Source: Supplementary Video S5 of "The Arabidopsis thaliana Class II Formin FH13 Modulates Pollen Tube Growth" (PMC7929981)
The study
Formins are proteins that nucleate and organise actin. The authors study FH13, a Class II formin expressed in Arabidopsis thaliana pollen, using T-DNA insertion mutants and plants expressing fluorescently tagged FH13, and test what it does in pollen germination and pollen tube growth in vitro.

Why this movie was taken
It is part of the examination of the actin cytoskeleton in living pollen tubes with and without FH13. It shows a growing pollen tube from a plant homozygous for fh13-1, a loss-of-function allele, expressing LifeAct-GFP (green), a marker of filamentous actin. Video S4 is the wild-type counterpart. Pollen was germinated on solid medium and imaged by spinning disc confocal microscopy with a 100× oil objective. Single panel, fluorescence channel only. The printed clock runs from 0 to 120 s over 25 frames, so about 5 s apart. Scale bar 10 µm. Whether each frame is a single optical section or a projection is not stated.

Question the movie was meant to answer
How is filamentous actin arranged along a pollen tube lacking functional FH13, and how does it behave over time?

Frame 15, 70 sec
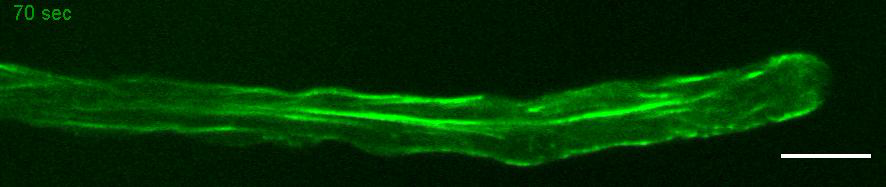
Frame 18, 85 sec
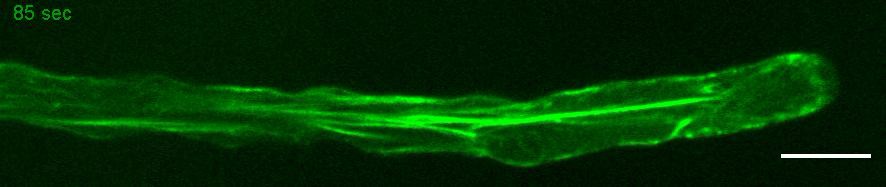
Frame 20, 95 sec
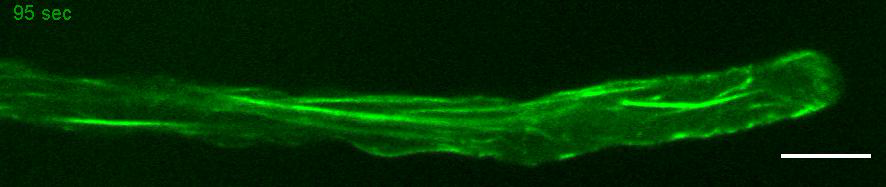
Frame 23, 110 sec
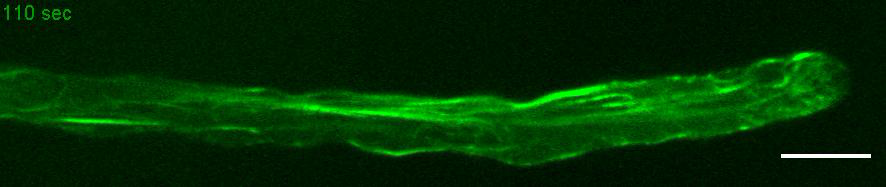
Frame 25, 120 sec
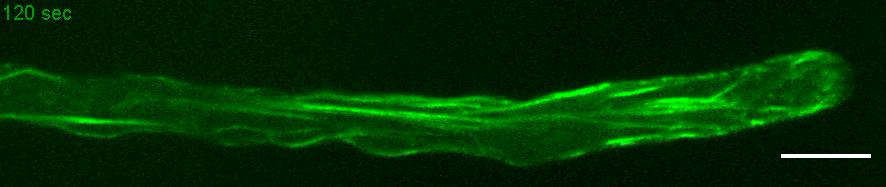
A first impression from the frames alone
Two bundles converge on a bright node that moves toward the tip just before the cable behind it parts. Frames: at 85 s the deep cable ends in a small crossing or knob, and a separate kinked bundle angles in from the outer flank. At 90 s both meet in one bright knob about 3-4 µm nearer the apex, and the cable behind is thinner, kinked and dimmer. At 95 s the cable is discontinuous: the front piece has a blunt rear end and a hook where the node had been. The hook is gone at 100 s, and only faint strands remain at 105 s. By eye the node moves about 0.6-0.8 µm/s, faster than the 0.43 µm/s filament elongation cited in the notes. Inference: an organelle or myosin-rich focus may gather bundle ends and haul them forward, stretching the cable until its crosslinks fail. The notes treat the knob, the outer-flank piece and the break separately; their order suggests one mechanical event. The alternative is several bundles passing through focus.

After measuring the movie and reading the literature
Actin cables regroup; hauling-and-snapping not supported
In one pollen tube an actin cable once ended in a bright hook and then showed a gap, but the separated piece then moved away from the tip, and neither the pulling nor a true break can be shown from this movie.

First, what cannot be tested: there are no z-stacks, no sub-second frames and no organelle or motor marker, so neither a pulling force nor a true break can be shown. The claim kept is narrow: in one event in one fh13-1 tube, the pictures do not support hauling until the cable snaps, and known bundle remodelling is the likelier account.

Part of the description holds. At 85 s the deep cable ends about 13 µm behind the apex; at 90 s its front end is 3.1 µm further forward with a compact bright knob; at 95 s there is a dark gap, a blunt-ended front piece and a hook. The stretch that becomes the gap was already dimmer at 90 s. The speed, 0.62-0.69 µm/s, rests on one interval. The flank bundle's bright part stops about 3.3 µm short of the knob, but a faint strand, above control paths, probably joins it to the side of the cable; that favours the reader in part.

The rest fails. A stub of the hook remains at 100 s. The front piece does not go on toward the tip: its front end stays, then falls back 4.4 µm, its rear end goes back 1.6 µm, and it shifts 1.8 µm sideways, assuming it is the same bundle. Strong knobs form about four episodes in this movie, and one of four is followed by a gap behind; in the wild type the single strong hook was followed by a thicker, continuous cable (0 of 1). A frame shuffle gives p=0.21 with little power. Rear blunt ends are equally common in both tubes (15 and 13, 11 of 25 frames each).

Against my reading: strong knobs are commoner here than in the wild type (8 against 1 of 25 frames; all blobs 222 against 120), though it is one tube each with different display scaling. My argument that the lost cable signal passed into the neighbouring bundle depended on the window and is withdrawn. Deep actin changes so much between frames (mean correlation 0.54 and 0.52) that identities are uncertain either way.

The paper says only that filaments were highly dynamic in both genotypes, citing these videos; Figure 8, its only figure of this experiment, is static. The nearest opened paper, PMC4287052, already shows shank bundles splitting, zippering and being severed in pollen tubes; its 0.43 µm/s is for individual filaments, so a faster bundle end is no anomaly. New is only the order of events, seen once. Fast z-stacks with an organelle marker would decide.

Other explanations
The first two are components of the best explanation, so figures overlap.
1) Bundle leaving the focal plane, or overlap of bundles at different depths: 40-50% as a contributor. FOR: sideways shift of 1.8 µm, falling total signal in two of five windows. AGAINST: no z data; total nearly unchanged in the other windows.
2) Local severing or debundling without hauling: 30-40% as a contributor. FOR: blunt rear end, cable already dim at the future gap, known in the shank. AGAINST: loss of focus gives the same picture.
3) Organelle or myosin focus gathers ends, hauls them and snaps the cable (the reader's): about 6%. FOR: 3.1 µm advance in one interval, faint junction of flank bundle with cable, then a gap. AGAINST: 1 event; one interval; front piece then goes backward; no motor or organelle channel; knob frames followed by a rear end behind them 3/8, against 1.7 expected (p=0.21), and all 3 belong to this event.
4) Imaging artefact (bleaching, splice, saturation): under 5%. Mean signal stays 55-60, all frames distinct.
5) fh13-1 effect: cannot be judged. Knobs are commoner in the mutant tube (222 against 120 blobs), blunt ends are not (15 against 13); one tube each, with different display scaling and background (25 against 0).

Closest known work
PMC4287052 (opened; review of pollen tube actin) is nearest. Figure 2D,E shows dynamic bundle formation in the shank: debundling, with one daughter then severed and depolymerised, and bundling by zippering; Table 2 gives shank elongation 0.43 µm/s, debundling 5.4 and bundling 2.3 x10^-4 events/µm²/s. Same: place and splitting, merging, severing. Differs: finer structures; no knob or hook in the passages read. Its 0.43 µm/s is for individual filaments, so a bundle end moving 0.62 µm/s is not comparable. What is left as new: only the order knob advance, gap, backward drift, seen once.
PMC3426786 (opened; review): plant bundles elongate, buckle, bundle and are severed; myosin-dependent sliding contributes; cortical arrays, not pollen.
PMC6321563 (opened; review): thinner shank bundles in pollen tubes undulate.
PMC3953408 (opened): circular turning bundles in root hairs; a static analogue of the hook.
PMC10346980 (opened): lipid droplets in Arabidopsis pollen tubes average 0.22 µm/s by actomyosin; no actin hauling in the passages read.
PMC10101649 (opened): severing of apical pollen filaments; not shank cables.
PMC4860496 (opened): fungal actin cables elongate and shrink at about 0.6 µm/s.
Abstract only: PMC3545444, myosin filaments fragment and compact membrane-bound actin in vitro; a lead for mechanism only.
Ten searches returned no report of an organelle hauling joined bundles until a pollen cable breaks; a limited search of titles and abstracts.

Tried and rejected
Lane-exchange argument, that the lost signal moved into the neighbouring bundle: withdrawn after a check (window-dependent; opposite signs in 9/24 steps; 2/7 large losses). First detector with absolute thresholds missed the f20 blunt end and was nearly blind in the dimmer wild type; replaced by a normalised one that finds it; only its frame correlations are used. A check's detector crashed; its profiles alone ran. The frame shuffle rests on 8 knob frames in about 4 episodes and has little power. My earlier statement that the flank bundle barely connects was softened after the path test, whose controls are rough.

